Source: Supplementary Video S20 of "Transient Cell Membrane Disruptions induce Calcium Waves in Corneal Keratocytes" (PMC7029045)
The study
The authors use a multiphoton laser to make a small, transient tear in the plasma membrane of a single corneal stromal cell, and image calcium in the field of view. They test extracellular and intracellular calcium sources, gap junctions, extracellular ATP and TRP channels, in cultured human and mouse cells and in human corneal rims.

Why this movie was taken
It is the apyrase condition in cultured primary human corneal stromal cells. Apyrase breaks down ATP (10 units/ml, 30 min, in DMEM); a separate movie shows DMEM alone. Green is the calcium indicator dye Cal-520-AM, brighter when calcium rises. The red circle marks the laser target on the source cell (target region 9 µm across, 820 nm, single full-power pulse). Single panel, 20x objective, 1 scan per second, 50 scans. No clock or scale bar is visible in the frames supplied; the time of the pulse is not stated. The strip at the left edge is unlabelled and appears to be part of the display, not the sample.

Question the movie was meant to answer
With apyrase present, does calcium change in the targeted cell or in other cells after the laser pulse, and if so when and where?

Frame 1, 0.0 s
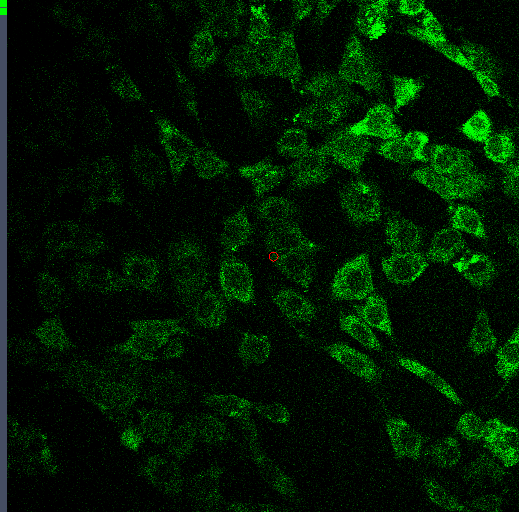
These corneal stromal cells, which maintain the collagen matrix of the cornea in life, are growing here as a loose culture of polygonal and spindle-shaped cells, many touching neighbours. Resting cells generally hold cytosolic calcium near 100 nM, about ten-thousandfold below the medium, by pumping it out or into the endoplasmic reticulum. A membrane tear lets calcium rush down that gradient and lets ATP leak out. In many cell types, that ATP binds P2 receptors on neighbours: P2Y receptors release stored calcium through IP3, and P2X channels admit it from outside. Gap junctions offer a second route between touching cells. Apyrase should degrade ATP outside the cells, so the test is whether a wound signal still arises and spreads without it.

The culture looks unstimulated: Cal-520 is dim in the cells around the target, and no bright cell or ring of cells centres on it. The target sits at the margin of a faint cell, so a rise there should stand out. Several cells farther away are brighter, but a single frame cannot separate higher calcium from more dye, thicker rounded cell bodies or uneven focus. Many cells show a dimmer centre, probably the nucleus, surrounded by brighter cytoplasm. Each cell's own later change will therefore be the useful measure.

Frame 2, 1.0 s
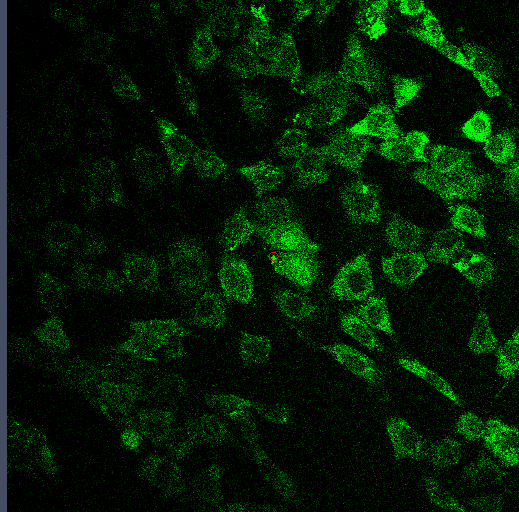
The wound has been made: calcium has risen in the cell at the target and in the body pressed against it, so apyrase does not block the initial response. Cal-520 brightens more than threefold through both within one scan, and a compact bright spot appears inside the target. That spot could be local calcium at the tear or laser-altered material. Calcium probably enters through the tear, perhaps amplified by store release. The dim centres have filled in, with the upper body brightest there, as expected if calcium passes through nuclear pores.

A thin darker seam suggests two touching cells, although one cell with two lobes is possible. If they are two, gap junctions, ATP or direct laser damage to both could explain the joint rise; one scan per second cannot order them.

The alarm has already left the pair. Cal-520 is up by about a third in the cell across the narrow gap from the target and in the cell to the side, with both dim centres filling. The first has no visible contact with the wounded cell, so ATP that crossed the gap before apyrase destroyed it is a real possibility, as are fine processes too thin to see. The faint cell just above the pair, although it touches the upper body, shows no clear rise yet.

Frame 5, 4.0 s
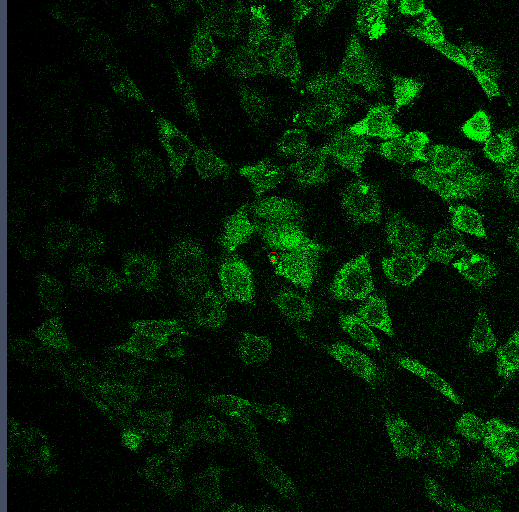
The calcium response now takes in the cell just above the pair, while the two neighbours that began first keep climbing. Cal-520 in the cell above jumps between 2 and 3 s and has about doubled by 4 s. The cell to its side also reaches more than twice its starting level, through a steady climb rather than a jump. The cell across the gap has risen by about 70%, and its nucleus is no longer dimmer than its cytoplasm. The cell below the pair and those farther to the side show no clear rise, so the spread is selective.

The order does not simply follow visible contact: the cell above touches the upper body yet lags one to two scans behind the cell across the gap. A lag of that size suits IP3 or calcium crossing gap junctions, with store release in the recipient. ATP diffusing across a narrow gap would better suit the early responder, so both routes may be in use; timing alone cannot decide.

The wounded pair is starting to part. The upper body holds its peak, while Cal-520 over the targeted cell's nucleus has already lost about a third of its rise since 1 s, whether through falling calcium or escaping dye.

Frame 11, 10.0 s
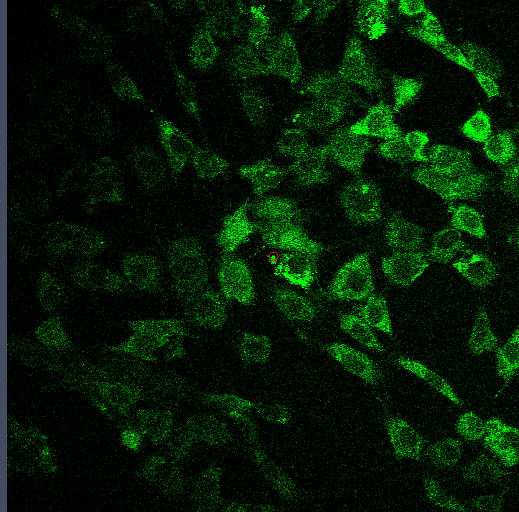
The targeted cell is now behaving differently from the body pressed against it, which supports the reading that they are two cells. Its diffuse Cal-520 signal keeps falling, and over the nucleus less than a third of the rise remains. From about 5 s, bright granules build along its margin from near the target to the far end. The upper body stays diffusely bright, fading slowly. Calcium may be falling as the wounded cell pumps it out and organelles take it up; mitochondria, ER or lysosomes holding some dye would then brighten. Dye leaking through an unsealed tear could equally dim the cytosol and nucleus, but would not by itself brighten the granules. Cal-520 alone cannot show resealing.

A slower response begins in the cell just below the targeted cell. From about 6 to 9 s its Cal-520 signal creeps up, nearly 20% above rest by 10 s, with its dim nucleus starting to fill. The nearest edge of a triangular cell farther along on that side may be rising too. This ramp differs from the abrupt rises in the first neighbours, as if a weaker or slower messenger reaches these cells. The cell beside the pair brightens further to about three times its resting level, the cell above levels off, and the cell across the gap has passed its peak. Farther cells show no change, so recruitment continues only close to the wound.

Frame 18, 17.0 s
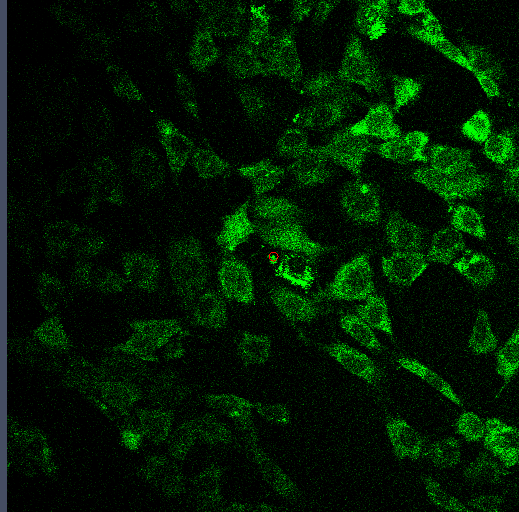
The wound signal is still recruiting cells, slowly, while the earliest responders recover. The cell below the targeted cell has climbed to nearly 50% above rest, and its nucleus, dark at the start, has more than doubled in brightness. The triangular cell farther along follows: the edge facing the wound brightens first and its nucleus is now filling. More distant cells keep dim nuclei and steady brightness, so this is calcium in these two cells and not a focus shift. A messenger passed on from cell to cell through gap junctions, or a low level of nucleotide persisting near the wound, could give such a slow climb.

The targeted cell has lost most of its diffuse signal. Its nucleus is back to about its own brightness before the wound, so pumping alone could still explain the fall, although dye escaping through the tear is possible. The granules stay bright and form a partial ring around it. The compact spot in the target persists, which fits laser-altered material better than a brief calcium influx.

The upper body and the cell above it fade slightly but stay diffusely raised. The cell beside them has reached a plateau about three times its resting level. In the cell across the gap, about half the rise has gone and the dim centre is starting to reappear, so its calcium is falling.

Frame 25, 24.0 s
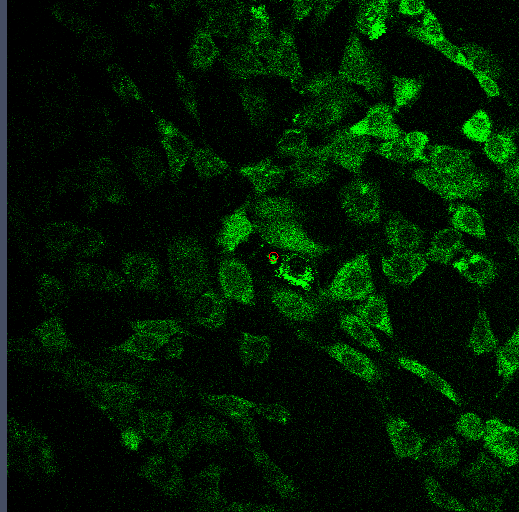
The slow, second group of cells keeps responding as the first group recovers. The cell below the targeted cell is now nearly 60% above rest and its nucleus has almost caught up with its cytoplasm. The triangular cell is about a quarter above rest, with its nucleus still filling. Neither spikes; both ramp, so calcium entry or release in them only slightly exceeds removal. This is a gradual outward spread on the side away from the first neighbours, without a regenerative wave.

The first neighbours differ in how they recover. The cell across the gap has lost about 70% of its rise, and the cell above nearly half. The upper body has lost about a quarter, and the cell beside them is only just leaving its plateau. Calcium has stayed up for about 20 s in that last cell, longer than one short burst of store release would easily explain. Continued IP3 signalling or store-operated entry could sustain it, but the dye cannot tell them apart.

The targeted cell's nucleus has slipped to or slightly below its level before the wound while the granules stay bright, which begins to favour lost dye over pumping alone. The upper body has kept its diffuse dye despite touching this cell, so it probably was not torn open itself. Any gap junctions between them may also have closed, as high calcium promotes in other cells.

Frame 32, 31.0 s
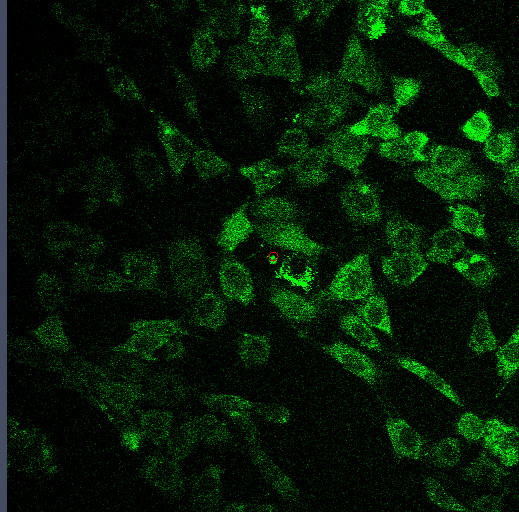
The system is not yet steady: early responders are falling while late responders are still creeping up. The cell across the gap has shed about 80% of its rise and regained its dim centre, and the cell above about half. The upper body and the cell beside them are declining more slowly from higher levels, so their entry or release still nearly balances the pumps. None fires a second spike, unlike the repeated spikes seen in some IP3-driven responses.

The cell below is now about two thirds above rest and its nucleus no longer stands out as dim. The triangular cell is about a third above rest. Their climb is flattening, as expected when removal catches up with entry or release. Beyond them, single cells change little or not at all, apart from a slight field-wide drift far smaller than these rises, so the response with apyrase stays within roughly 90 micrometres of the target.

In the targeted cell the nucleus is now darker than before the wound, while the granules hold their brightness and position. Falling calcium should not take it below rest, so dye loss from cytosol and nucleus is the likelier cause. Its darkness then no longer reports low calcium, and Cal-520 cannot show whether this cell is recovering or dying. The granules are not visibly unloading calcium or losing dye.

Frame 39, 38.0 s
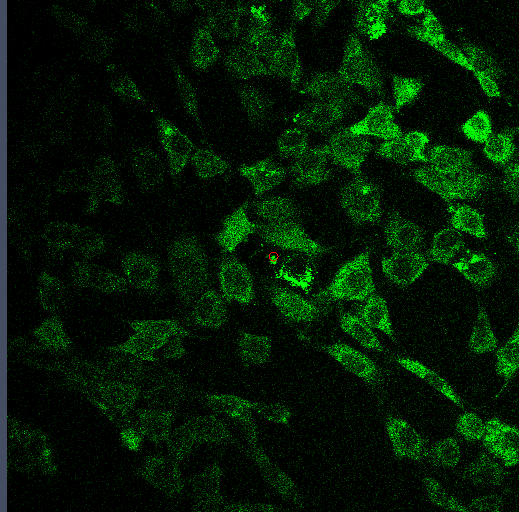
The response is winding down in the first neighbours and levelling off in the late ones. The upper body has now lost nearly half of its rise and the cell above about 70%, while the cell across the gap is practically back at rest with a dim nucleus again. The cell beside them stays brightest, at more than twice its resting level, and its nucleus has not reappeared as a dim centre. Cells that never responded keep their brightness over the same period, so bleaching cannot explain these declines; calcium is being cleared, at a different pace in each cell. The slowest cells probably still have entry or release nearly matching their pumps.

The cell below the targeted cell and the triangular cell hold about two thirds and one third above rest, with filled or partly filled nuclei, and climb little further. No additional cell joins them.

The targeted cell still has a dark nucleus and a crescent of bright granules, with no diffuse signal returning. Dye lost from the cytosol cannot come back even if the membrane has since resealed, so this persistence says little about repair. The granules' stable arrangement shows that the cell remnant is not visibly breaking up on this timescale, but not that the cell will survive.

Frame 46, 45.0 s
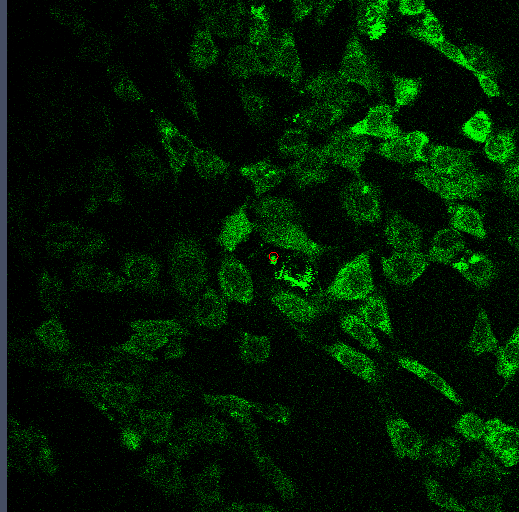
At 45 s the late responders hold their plateau while the first ones continue to recover, so with apyrase present the wound signal has recruited only cells within roughly 90 micrometres of the target. The cell below stays about 70% above rest, its nucleus now as bright as or brighter than its cytoplasm, and the triangular cell stays a little over a third above rest. Neither has begun to fall. The upper body has lost about half its rise, and the cell above it most of its own. The cell across the gap is at rest, and the cell beside them still holds about two thirds of its rise with no dim nucleus returning. Calcium has therefore outlasted the pulse by more than 40 s in some neighbours but not in all, without oscillating. Distant cells keep the same dim nuclei and brightness.

The targeted cell's nucleus stays dark and its crescent keeps nearly the same pattern, with only slow rearrangement. Short threads and granules cannot be told apart reliably at this resolution, so mitochondria that kept dye and took up calcium remain only one candidate; ER or lysosomes are others, and a marker would be needed. The movie shows that extracellular ATP degradation does not abolish local spread; alone, it cannot show whether the range is shortened.

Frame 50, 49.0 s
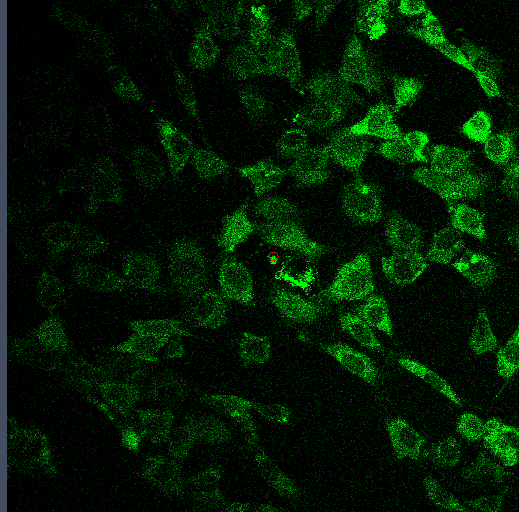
The cells do not visibly change state in the last four seconds: the first neighbours hover near the end of their slow decline, the late responders hold their plateau, and no new cell joins. The response has therefore not fully recovered when recording ends. The cell beside the pair is still at about two and a half times its resting level, the upper body at more than twice, and the cell below about 70% above rest. The cell above is close to rest and the cell across the gap has reached it. The targeted cell keeps its dark nucleus and bright crescent, unchanged in these seconds.

With apyrase present, calcium rose at the target, across the gap and in the cell beside by 1 s, in the cell above by 3 s, and then slowly in two more cells from about 6 to 10 s onward. Bulk extracellular ATP is therefore probably not essential for this short-range spread. Gap-junction transfer fits the contact neighbours and could fit the slow recruits. ATP surviving in narrow gaps fits the early responder that has no visible contact, and ADP formed briefly as apyrase degrades ATP could still act on P2Y receptors, although apyrase goes on to degrade ADP as well (PMC3706437). Separating these needs gap-junction and P2-receptor block.

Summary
In corneal stromal cells, low resting calcium makes a membrane tear an immediate signal: calcium can enter, and messengers or ATP can carry the alarm onward. At 0 s, Cal-520 was dim around the target. By 1 s, calcium had risen more than threefold in signal in the targeted cell and the body pressed against it, and by about a third in the cell across the gap and the cell beside the pair. The cell above joined at 3 s. From about 6 to 10 s a slower response began in the cell just below the targeted cell and in a triangular cell farther along. These climbed to about 70% and nearly 40% above rest, with their nuclei filling in, and levelled off by about 35 s. The targeted cell lost its diffuse signal from about 3 s, its nucleus ending darker than before the wound beside a bright granular crescent, probably through dye loss with some dye kept in organelles. Recovery differed between cells. The cell across the gap was back at rest by about 35 s and the cell above nearly so by 45 s. The upper body had lost half its rise, and the cell beside it, after a plateau at about 12 to 20 s, only about 30%. No cell beyond roughly 90 micrometres clearly responded.

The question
Yes: with apyrase present, calcium rose in the targeted cell and in nearby cells, in a fast group (1 to 3 s) and a slow group (from about 6 to 10 s). Cells that did not respond kept steady brightness and dim nuclei, so neither bleaching nor focus explains these changes. The movie cannot report the targeted cell's later calcium, because its dye is probably lost, and the pulse time is known only to within about one scan. In the separate DMEM movie, calcium also passed mainly among cells close to or touching the source, and slowly, but weak rises appeared within a second at roughly 150 to 200 micrometres and a cell about 200 micrometres away rose strongly at around 40 s. That is consistent with apyrase shortening the reach, but the cells there are longer and more connected, and one movie of each cannot prove it. In the 18α-GA movie calcium still rose in several neighbours, so gap junctions are not shown to be the only route either. In cultured astrocytes, apyrase spared the persistent calcium rise near the stimulated cell and cut the distant transient area to 18%, while gap-junction blockers nearly abolished transient rises (PMC5640625). In BV-2 microglia, apyrase suppressed most of the spread (PMC5553643), so the answer depends on cell type.

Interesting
First, the targeted cell lost diffuse signal, to below its starting level over the nucleus, but kept a bright crescent. This suggests dye escaped through a slowly sealing tear while organelles retained it; I am fairly sure of dye loss and unsure of the organelle. Adding propidium iodide at different delays would time resealing, and a mitochondrial or ER marker would identify the crescent.

Second, calcium in the cell beside the pair climbed for over 10 s and stayed high for over 40 s without oscillating, while the cell across the gap recovered within about 35 s. Sustained entry, perhaps store-operated, could explain the long response. The difference is clear, its cause a guess. Calcium-free medium or an Orai blocker added after the rise would test entry.

Third, the cell across the gap responded within one scan without visible contact, whereas the cell below and the triangular cell ramped up over some 25 s. The first suits a nucleotide crossing a narrow gap faster than apyrase can remove it; the second could be gap-junction relay or residual nucleotide. Similar slow recruitment in the DMEM movie means that ADP made by apyrase is not needed to explain it. The two timings are clear, the messengers are guesses. P2Y blockers, gap-junction block together with apyrase, and heat-inactivated apyrase would test them.

